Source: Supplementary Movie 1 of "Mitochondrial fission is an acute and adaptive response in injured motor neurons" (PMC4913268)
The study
The authors made transgenic mice (Atf3:BAC Tg) in which nerve injury switches on mitochondria-targeted GFP and Cre recombinase in the injured neurons. They use them to study mitochondrial shape, transport and quality after injury, with and without the mitochondrial fission gene Drp1.

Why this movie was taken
It is the Drp1-intact reference, an Atf3:BAC Tg mouse 3 days after the sciatic nerve was cut; companion movies show injury-induced Drp1 knockout mice and 7 days after injury. The proximal region of the nerve was surgically exposed in the living, anaesthetised mouse and filmed in a single focal plane by laser-scanning confocal microscopy (×60 water-immersion objective). Green is GFP in the mitochondria of injured axons; there is one panel and one channel. Images were recorded every 5 s; the file has 80 frames, so about 6.5 min if every recorded image was kept (not stated). No clock or scale bar is visible in the frames supplied.

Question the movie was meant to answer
Do the labelled mitochondria in these injured axons move or stay in place, and if they move, how fast and how many?

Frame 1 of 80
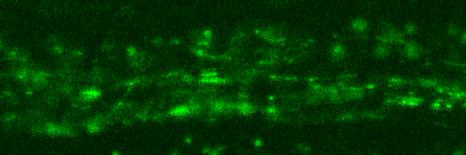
Axons in the proximal stump of a cut sciatic nerve are three days into their injury response. Their cell bodies, in the spinal cord and dorsal root ganglia, have switched on Atf3, so the transgene fills their mitochondria with GFP; uninjured axons should stay dark. In rats, Schwann cells near a nerve cut also raise ATF3 (PMC2556676), so a labelled body outside the axon rows is not certainly axonal. Reporter made in the cell body, or mitochondria carrying it, must already have travelled into these axons.

Mitochondria supply ATP and buffer calcium far from the soma. In other neurons, kinesin-1 carries them outward along microtubules and dynein returns them, both through Miro/TRAK adaptors, while docking holds many in place. Drp1, intact here, divides them into pieces that are probably easier to haul. A regrowing axon likely needs more of this traffic, and the movie asks how many mitochondria move, and how fast.

At this moment the labelled mitochondria lie as short rods and dots in rows along the nerve's length, as expected for organelles on axonal microtubules. Some pairs run side by side, in one axon or in close neighbours. Larger bright patches may be clustered mitochondria, or several overlapping; the rounder, hazy spots are probably out of focus. Gaps between the labelled mitochondria leave room to see movement, but one frame cannot separate travelling mitochondria from docked ones.

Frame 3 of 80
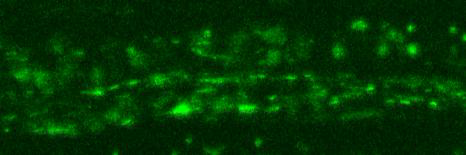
Mitochondria in these axons fall into at least two groups, travelling and held in place. The plump bright patch in the central row has probably come apart into a thin rod that stays put and a brighter mitochondrion, or small cluster, that moves along the row by about two of its own lengths per recorded interval, to the right in both steps. That path follows the axon's gentle curve, as expected of motor-driven transport on microtubules. This supports the overlap reading of that patch: a mobile mitochondrion passing a docked one. Drp1 fission is possible, but no constriction is seen.

Other short rods appear along the same row behind and ahead of it, probably further traffic, though at 5 s sampling their identities are uncertain. Meanwhile the large cluster and the long rod in the lower axons, and the round spots nearby, keep their places, which argues against the whole nerve sliding. The nerve's orientation is not given, so outward and return transport cannot be told apart.

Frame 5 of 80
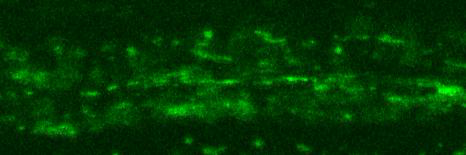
Transport along the central axon probably continues into the next recorded image: a bright mitochondrion again lies farther right, while the short rod behind it stays docked. The advance is only about one body length if this is the same organelle; a faster follower could have taken its place, so its speed is uncertain.

The larger change comes in the last 5 s and is probably not mitochondrial behaviour. Across several axons at once, most round spots in the upper right vanish, hazy patches in the upper axons sharpen into thin, partly kinked rods, and the bright clusters in the lower axon blur. The docked rod and the small spots below the bundle hold their positions, so the tissue probably moved in depth, perhaps with breathing, bringing different mitochondria into focus. This supports the earlier out-of-focus reading of the hazy spots.

The large bright body now at the right end could therefore have been revealed rather than delivered, and neither fission nor mitochondrial loss can be inferred here.

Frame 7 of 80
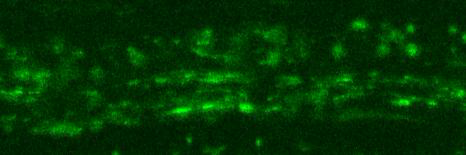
These axons keep most of their mitochondria docked, and the round spots in the upper axons now show it: they reappear in the same places within 5 s and stay there for the next image. They had left the focal plane, not the axon, which supports tissue movement in depth. The kinked rods blur again as the plane returns. The large bright body at the right end also gives way to a smaller, dimmer one; departure and defocus cannot be separated.

The last 5 s, at a steadier focus, are better evidence for transport. In the lower axon a bright patch shortens while a separate rod appears just to its right and the compact cluster beyond holds still, probably a mobile mitochondrion leaving a docked one. Farther right, two neighbouring rods become one brighter body beside a stationary spot, probably by one moving onto the other. Overlap explains this without fusion, and neither membrane fusion nor Drp1 fission can be resolved here.

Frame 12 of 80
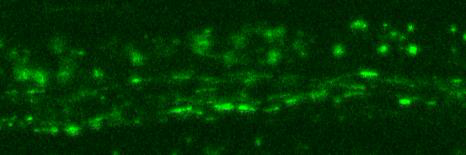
One mitochondrion now makes the clearest sustained run so far: along the central axon, a bright rod advances right in all five recorded steps, roughly one to two of its own lengths each time, with no reversal or visible stop. The round spots in the upper axons hold still throughout, so tissue sliding cannot explain it. Such one-way movement is expected of a motor, kinesin or dynein, staying engaged on microtubules. The uneven steps could reflect changing drag or brief pauses hidden by the 5 s sampling, and they make the short advance noted earlier more plausible as the same kind of travel.

A smaller mitochondrion probably follows the same route from the left over the last three intervals.

In the lower axon, the patch beside the docked cluster edges right early, then stays there for about 20 s, perhaps a mobile mitochondrion pausing or docking. The long patch at lower left ends as separate spots; regrouping, focus or fission could explain that.

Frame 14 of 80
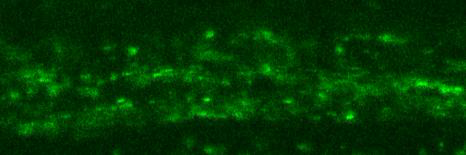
Transport along the central axon continues for one more step before tissue movement interrupts the view. In the first 5 s, the bright mitochondrion advances right by nearly two of its own lengths, one of its longer steps, while the round, docked mitochondria above stay put. The smaller follower on the left also moves right, by about one length. A small mitochondrion now trails the leader; it could be faster traffic, a body brought into focus, or a Drp1-cut fragment, but no constriction is seen.

In the lower axon on the right, one compact body resolves into two rods beside a stationary spot. If this is the pair that merged earlier, the separation favours overlap over lasting fusion, though fission remains possible.

In the next 5 s, most round spots vanish, the lower rows blur and kinked rods reappear above, again probably a shift in depth. Two bright rods now lie at the right. The farther one may simply have been revealed, but the nearer lies a little over one body length ahead of the leader's last position, where its next step would put it. The run therefore probably continues through the shift, though one blurred image cannot prove the identity.

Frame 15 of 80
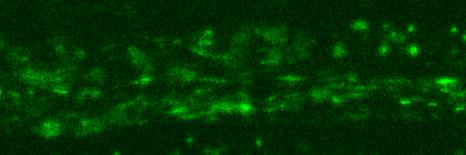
The axons' docked mitochondria come back into view as the tissue probably returns to its earlier depth, so this interval mainly says which organelles stayed put. Round spots are again visible in the upper axons at the right, the kinked rods above fade, and the lower axon again shows its compact bright cluster with a longer patch trailing to its left. Organelles that disappear and return together within 5 s were not carried away and replaced, nor degraded by mitophagy.

In the central axon, a bright, elongated mitochondrion now lies near the right end, on the leader's path. It is a little over one body length beyond the rod that matched the leader in the blurred image, and its size and brightness fit. It is therefore probably the leader, still travelling right at much the same pace, as expected of motors that stay engaged while the tissue moves in depth. A newly focused organelle at just this place remains possible. Two other rods lie behind it, and either might be the follower. No fission or fusion should be read from this step.

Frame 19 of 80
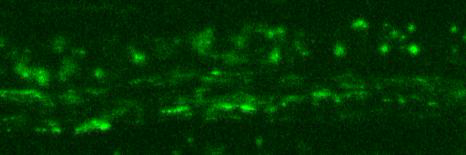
Transport is visible again along the central axon once focus settles. A small mitochondrion advances right in each of the last three steps, by roughly two of its own lengths per 5 s, while the round mitochondria above stay docked. It probably starts from the rod on the left that barely moved in the first step; if so, this is a pause followed by renewed motor pulling, though the dimming between leaves identity uncertain.

A long, thin mitochondrion, or a close file of several, enters from the left edge, its front moving right over the last two steps. Below it, the bright patch at lower left shifts its brightest part from its left to its right end while its left edge barely moves, perhaps one mitochondrion sliding over a docked one.

The bright mitochondrion at the right end of the central axon reaches the edge of the field in the first step and is then gone, so it was probably carried out of view. Other rods on the right fade in the same step, where departure and defocus cannot be separated. The central cluster in the lower axon resolves into two bodies; fission is not established.

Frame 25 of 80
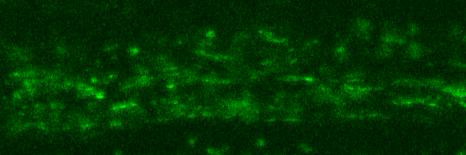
A mitochondrion in the lower axon completes the run hinted at earlier: it leaves the bright patch at lower left, travels right for five consecutive steps, about one to two of its own lengths each, and meets a docked rod. The rod brightens first at its left end, then at its right, and 5 s later is dimmer but still in place while a bright body lies ahead, against the docked cluster. The simplest reading is one organelle driven past another, showing that a parked mitochondrion need not block its axon's microtubule tracks. This supports the earlier sliding interpretation; fission or exchange during contact cannot be excluded.

Above it, the long form that entered from the left resolves into several shorter pieces spreading rightward, probably a file of mitochondria rather than one being cut by Drp1, though individual identities are uncertain.

In the final 5 s the round docked mitochondria fade and kinked rods return, so the tissue has probably shifted in depth again, and the traveller's fate is hidden.

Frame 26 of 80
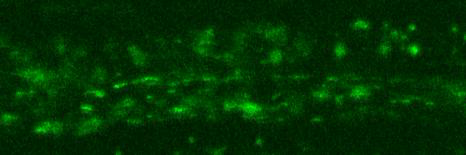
The docked mitochondria return together as the tissue probably settles back to its earlier depth, so this step tests anchoring better than transport. The round spots of the upper axons reappear in their usual places and the kinked rods fade, while the small spots below the bundle barely shift.

In the lower axon, a rod is still parked to the left of the bright docked cluster, which fits the traveller having passed it rather than carried it off. The cluster again has a dimmer patch on its left; the traveller may have paused there, or moved on unseen. The lower-left patch is bright again too, so the traveller probably left a resident mitochondrion behind, though a new arrival could look the same.

Short rods along the central axon fit the file seen earlier, and a compact rod below its left part is newly visible. Either could have moved or been refocused, so no speed or fission can be inferred from this step.

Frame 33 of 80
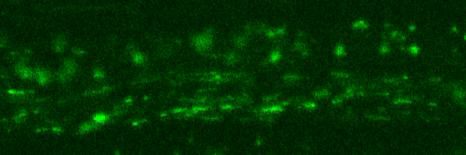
At least one long mitochondrion is being carried fast through the lower-left axons: over the last two steps it advances right by about one of its own lengths, or slightly more, each time, then lies over the upper end of the oblique patch. The spots beneath its path and the round mitochondria above hold still, so a motor, not tissue sliding, is probably moving it. Its shorter final shape could be tilt or focus; Drp1 division is not shown.

Two small mitochondria probably run rightward in file just ahead, slowly at first and then faster. Their spacing varies, suggesting separate motor-driven cargoes rather than one rigid body.

The lower-left patch resolves into spots that then stay put, supporting a resident population there. The bright central cluster, called docked earlier, now looks only partly anchored: its left-hand spot stays, but its main body lengthens rightward, then gives way to a rod with another farther right. A paused mitochondrion may have resumed travel, though passing traffic or focus could contribute.

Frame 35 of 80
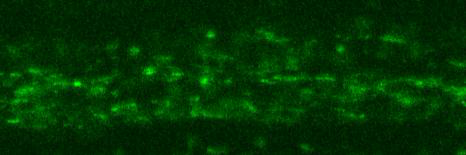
Transport runs on for one more step before the tissue shifts. In the first 5 s, the bright mitochondrion lying over the oblique patch advances right by about one of its own lengths and pulls clear, leaving the patch in place. It was therefore passing a resident mitochondrion, not docking there. The two small mitochondria ahead also move right, closing their spacing, which again suggests cargoes pulled by separate motors.

Farther along, the rod that had appeared ahead of the central cluster probably advances by about two lengths and now looks rounder, while the rod behind it stays put. This strengthens the idea that a paused mitochondrion resumed travel, though its identity is inferred from position. The round mitochondria above hold still, so these are movements within axons.

In the next 5 s, most round spots vanish and different rods appear in many axons, while spots below the bundle remain in place. Another shift in depth is likely, so the travellers' fates are hidden and neither fission nor mitochondrial loss can be inferred.

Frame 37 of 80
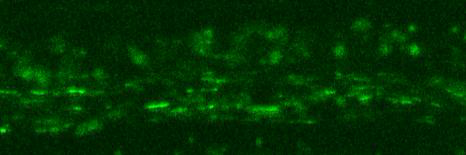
The docked mitochondria come back into view in two stages, which suggests that they sit at different depths within the bundle and that the tissue settles back gradually this time. After 5 s the round spots in the upper right axons begin to reappear while the kinked rods nearby are still sharp; 5 s later the round spots are clear and the rods have blurred. Two spots below the bundle keep their places, so there is little sideways sliding.

In the lower axon left of centre, a hazy patch gives way to a thin, bright rod a little less than one body length farther right. This is probably the long mitochondrion that had crossed the oblique patch: it lies farther along the same line, has a similar length once in focus, and the hazy bodies between fall at fairly even steps. If so, motors kept pulling it while the tissue moved, somewhat more slowly than before, although sharpening focus makes single steps unreliable. The longer bright rod farther along probably came into focus where there had been haze.

Mitochondria in the left row stay in line but regroup too much to follow, so those travellers cannot be identified, and no fission can be read.

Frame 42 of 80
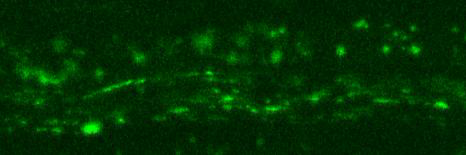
Transport dominates these 25 s, because the round docked mitochondria in the upper axons stay sharp and still while several others travel right, none clearly left. At lower left, a bright mitochondrion enters from the edge and advances by less than its own length per step at first, then by more than one in the last two. It passes resident spots that remain behind it and ends over the oblique patch, where the intense, rounded body is probably two mitochondria overlapping; fusion is not shown. The faster phase could reflect more engaged motors or less drag.

In the row above, a file of rods keeps moving along one upward-curving path, its front covering about one to two rod lengths per step. It ends as a long thin form with a small body ahead, perhaps one stretched mitochondrion or a close file. Far right, another bright mitochondrion runs right at uneven speed, barely moving at first.

The lower central axon regroups without a traceable run.

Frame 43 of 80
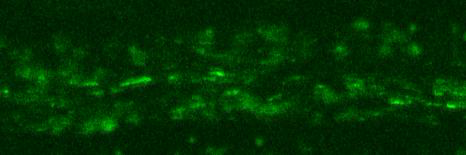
The fast mitochondrion at lower left probably keeps travelling through this interval. The intense body over the oblique patch resolves into a dim patch left behind and a brighter rounded body about one length to the right. That favours overlap with a resident mitochondrion over lasting fusion, and it extends the run by about one more step. Both parts are hazy, however, so fission or refocusing cannot be excluded.

The tissue has probably shifted in depth again, less completely than before: the round docked mitochondria blur without vanishing, and the spots below the bundle hold their places. Dimming across the lower axons is therefore not mitochondrial loss.

In the row above, the long thin form is replaced by a short bright rod near its former front, with smaller pieces behind. This fits a close file better than one stretched organelle, though partial defocus could look the same. The front barely advances. At the far right, two bright rods lie slightly farther right, consistent with continued transport, but their identities are uncertain.

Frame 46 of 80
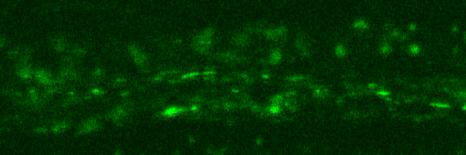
The mitochondrion that crossed the oblique patch keeps running along the lower axon, with three more rightward steps of about one body length each and no visible stop. The oblique patch stays behind, confirming that the two only overlapped and did not fuse lastingly. Counting its earlier steps from the left edge, this organelle has probably travelled for at least 40 s, as expected if its motors stay engaged or are quickly replaced. A smaller mitochondrion runs ahead with a varying gap, so the two are probably separate cargoes. The leader looks sharper as it goes, but the round docked mitochondria also blur and then sharpen, so refocusing explains this best.

In the row above, the rods also shift right and briefly line up as one long, uneven form before separating, which supports a close file over one stretched organelle.

Far right, a rod moves right in unequal steps. The bright body in the lower central axon sharpens largely in place, so it was more likely refocused than delivered.

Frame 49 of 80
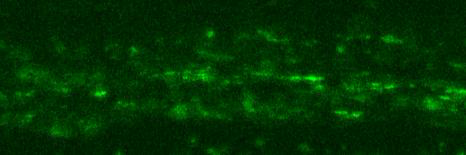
The mitochondrion that had been running along the lower axon now slows almost to a stop: over two steps it advances by only a fraction of its length, while the round docked mitochondria above and the spots below hold still. This looks like a pause within one axon, with motors perhaps detached, opposed or held by an anchor. The smaller mitochondrion ahead also stalls for one step, then is no longer separate; it may have overlapped the leader or moved on.

Pausing is local, because a thin rod entering from the left edge below advances right by more than its own length in one step. Far right, a bright mitochondrion probably runs right in unequal steps, although close neighbours make a swap possible.

In the last 5 s most round spots vanish and kinked rods return, indicating another depth shift. Two bodies in the central row keep roughly their spacing while appearing farther right, consistent with a travelling pair, but refocusing could mimic this. The paused mitochondrion's fate is hidden.

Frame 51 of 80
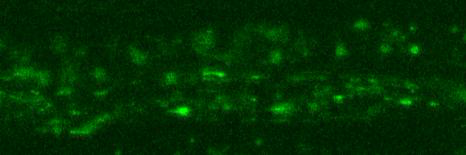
The docked mitochondria of the upper axons return to their usual places in the first 5 s, as the tissue probably settles back in depth, so the next 5 s are better evidence for transport. In that step, a bright body in the middle row lengthens into a rod whose centre lies about half a length farther right. In the axon below, farther right, a compact mitochondrion advances by about one length. Both changes fit motor-driven movement.

The bright body in the lower central axon stays almost fixed, and could be the traveller that had paused, though the focus change breaks its identity.

Over the oblique patch at lower left, a long, sharp form replaces two hazy bodies. A long mitochondrion arriving over the residents could explain this, as could refocusing; fusion is not shown.

The suspected travelling pair loses its constant spacing, then fades, weakening that reading. At the far right of the lower axon, two adjoining bodies come apart in the last 5 s: the right-hand one keeps its place, while the other now lies more than one length to the left. This could be a mitochondrion setting off against the main traffic, pulled by the opposite motor, but one step could also be a swap between neighbours.

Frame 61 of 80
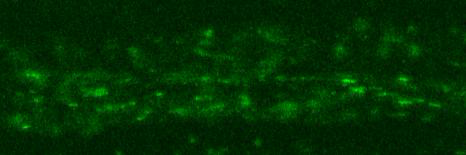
One mitochondrion now travels left, against the main traffic. In the lower axon at the right, the bright body that had separated from its stationary neighbour moves left at every recorded image for about 35 s, by roughly one to two body lengths in most steps but less in two. It brightens the docked cluster near the middle of the nerve when it arrives, then stays there. A rightward mitochondrion seems to cross it on the way. As the upper round mitochondria hold still, the opposite motor is likely pulling it, dynein if rightward is outward, although identity across 5 s gaps rests on its continuous path.

The parked mitochondrion in the lower central axon probably resumes travel about halfway through. Its bright body lengthens rightward, a compact body then lies ahead for two steps, and a rod remains behind. It is then lost close to the same cluster, so both may have stopped there. A passing mitochondrion or Drp1 fission could also leave a resident rod behind; no division site is resolved.

In the row above, a compact mitochondrion runs right in uneven steps for about 20 s, then stops and holds its place to the end of the interval, as if it docked. Longer rods follow it rightward.

The long form over the oblique patch gives way to a compact resident spot, consistent with a passing organelle or refocusing. By the end, most round spots dim and kinked rods return.

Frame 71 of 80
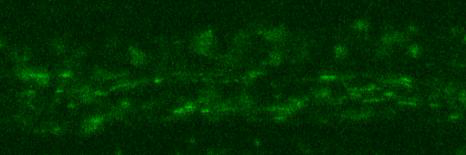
A mitochondrion in the lower axon at the right probably makes one of the steadiest runs of the movie: for about 40 s it moves right by roughly one body length per 5 s, then is gone, probably having left the field. The tissue settles in depth early and the upper round mitochondria hold still afterward, so motors staying engaged on the microtubules explain this better than sliding. Its identity across the sampled images rests mainly on its even pace. A small body beside it overlaps, then lies ahead, suggesting separate cargo.

Docked mitochondria persist around this traffic. The one that stopped in the row above keeps its place throughout, so its stop was a lasting one, and the oblique patch at lower left remains as spots near it come and go. In the lower central axon, a long bright mitochondrion lies briefly over the hazy resident cluster, which remains afterward; passing fits, but refocusing could contribute. Two spots at the left probably jump right within 5 s, although a swap is possible. No further leftward run is seen in these 50 s, and no fission is resolved.

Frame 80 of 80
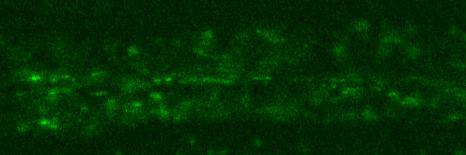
A large mitochondrion, or a small cluster travelling together, probably enters the lower-left axon and runs right for about 20 s at roughly one body length per step, ending over the resident oblique patch. It appears plump, then bent, then as two offset pieces. Separate cargoes drawn out along the microtubules could explain this, as could one flexible organelle or Drp1 division; no division site is resolved. The upper round mitochondria hold still, so motors are the likely cause. In the central row, a compact mitochondrion stays nearly in place for about 20 s, so docking or pausing again coexists with transport.

Late on, nearly all axons change appearance and even the spots below the bundle are disturbed, then return. Tissue movement therefore hides the traveller's fate and probably reveals the long thin form in the central row.

Overall, these injured axons hold many docked mitochondria alongside frequent traffic that is almost all rightward, with one probable leftward run. Some organelles switch state, setting off after a pause or stopping after a run. Without scale or orientation, absolute speed and outward or return direction remain unknown.

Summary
Axons in the cut nerve's proximal stump, three days after injury, carry Atf3-driven, GFP-labelled mitochondria in two states: docked, and travelling along the axon. Microtubule motors, kinesin or dynein, probably pull the travellers, while anchors hold the others. Some mitochondria switch between the states.

In the central axon, one mitochondrion runs right from 30 s to about 75 s and leaves the field. In the lower axons, another leaves a resident patch and probably passes a parked rod at 90–115 s. Soon afterwards a body docked in the central cluster for two minutes creeps right and probably departs (130–165 s). A third traveller crosses the oblique patch around 200–210 s, keeps running to about 225 s, nearly stops, and probably sets off again near 275 s. One mitochondrion runs left at about 245–285 s, against the traffic, and ends at a docked cluster. Another stops in the upper row near 290 s and stays for over a minute. A steady 40 s run follows (305–345 s), and a large one enters from the left in the last 45 s.

Round mitochondria in the upper axons stay put whenever in focus. Depth shifts, notably near 20, 65, 120, 170, 240 and 390 s, interrupt tracking. Fission, fusion and mitophagy are not resolved. Times assume every recorded image was kept.

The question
Partly answered. Some labelled mitochondria move and many stay in place. Movement is clearest in frames 8–16, 19–24, 30–34, 37–48, 50–58 and 62–70. The upper round mitochondria, which shift by only a pixel or two over the movie, show docking and rule out simple sliding.

Moving mitochondria typically advance one to two body lengths per 5 s. Without a scale bar this gives no absolute speed; if each is 2–3 µm long, a guess, it would be roughly 0.4–1.2 µm/s. Mitochondria in uninjured mouse saphenous axons averaged about 0.3 µm/s at rest and 0.7 µm/s during 50 Hz firing (PMC3876979), so this is plausible for motor transport. Linking bodies from image to image gives 28 rightward tracks of 20 s or more, where shuffled images give about two, but swaps and focus shifts prevent a reliable count or moving fraction. The Drp1-knockout companion at the same age also shows sustained, mostly one-way runs, so losing Drp1 does not abolish transport; rates need matched axons and scale.

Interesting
First, traffic is strongly one-sided: nearly every run goes right, and only one leftward run stands out. This could mean injury favours one transport direction, perhaps outward supply to the regrowing tip. I am confident of the bias, fairly confident of the single opposite run, and unsure which way the cell body lies. Marking nerve orientation, making kymographs of many axons and comparing uninjured axons with another mitochondrial label would test it.

Second, travellers probably pass resident mitochondria without lasting fusion (frames 19–25 and 42–46), so parked organelles need not block traffic. I am fairly confident for the oblique patch, although axons stacked in depth could mimic passing. Photoactivating single mitochondria, with an axon membrane label and faster volume imaging, would test this and detect brief content exchange.

Third, the upper axons' mitochondria look round and stay still while elongated ones travel below. Axons may differ in anchoring or injury state, these may be rods seen end-on, or some may lie outside axons, since Schwann cells near a cut can also raise ATF3 (PMC2556676); I am unsure. Three-dimensional imaging with syntaphilin, axon-type, Schwann-cell and membrane-potential markers would help.

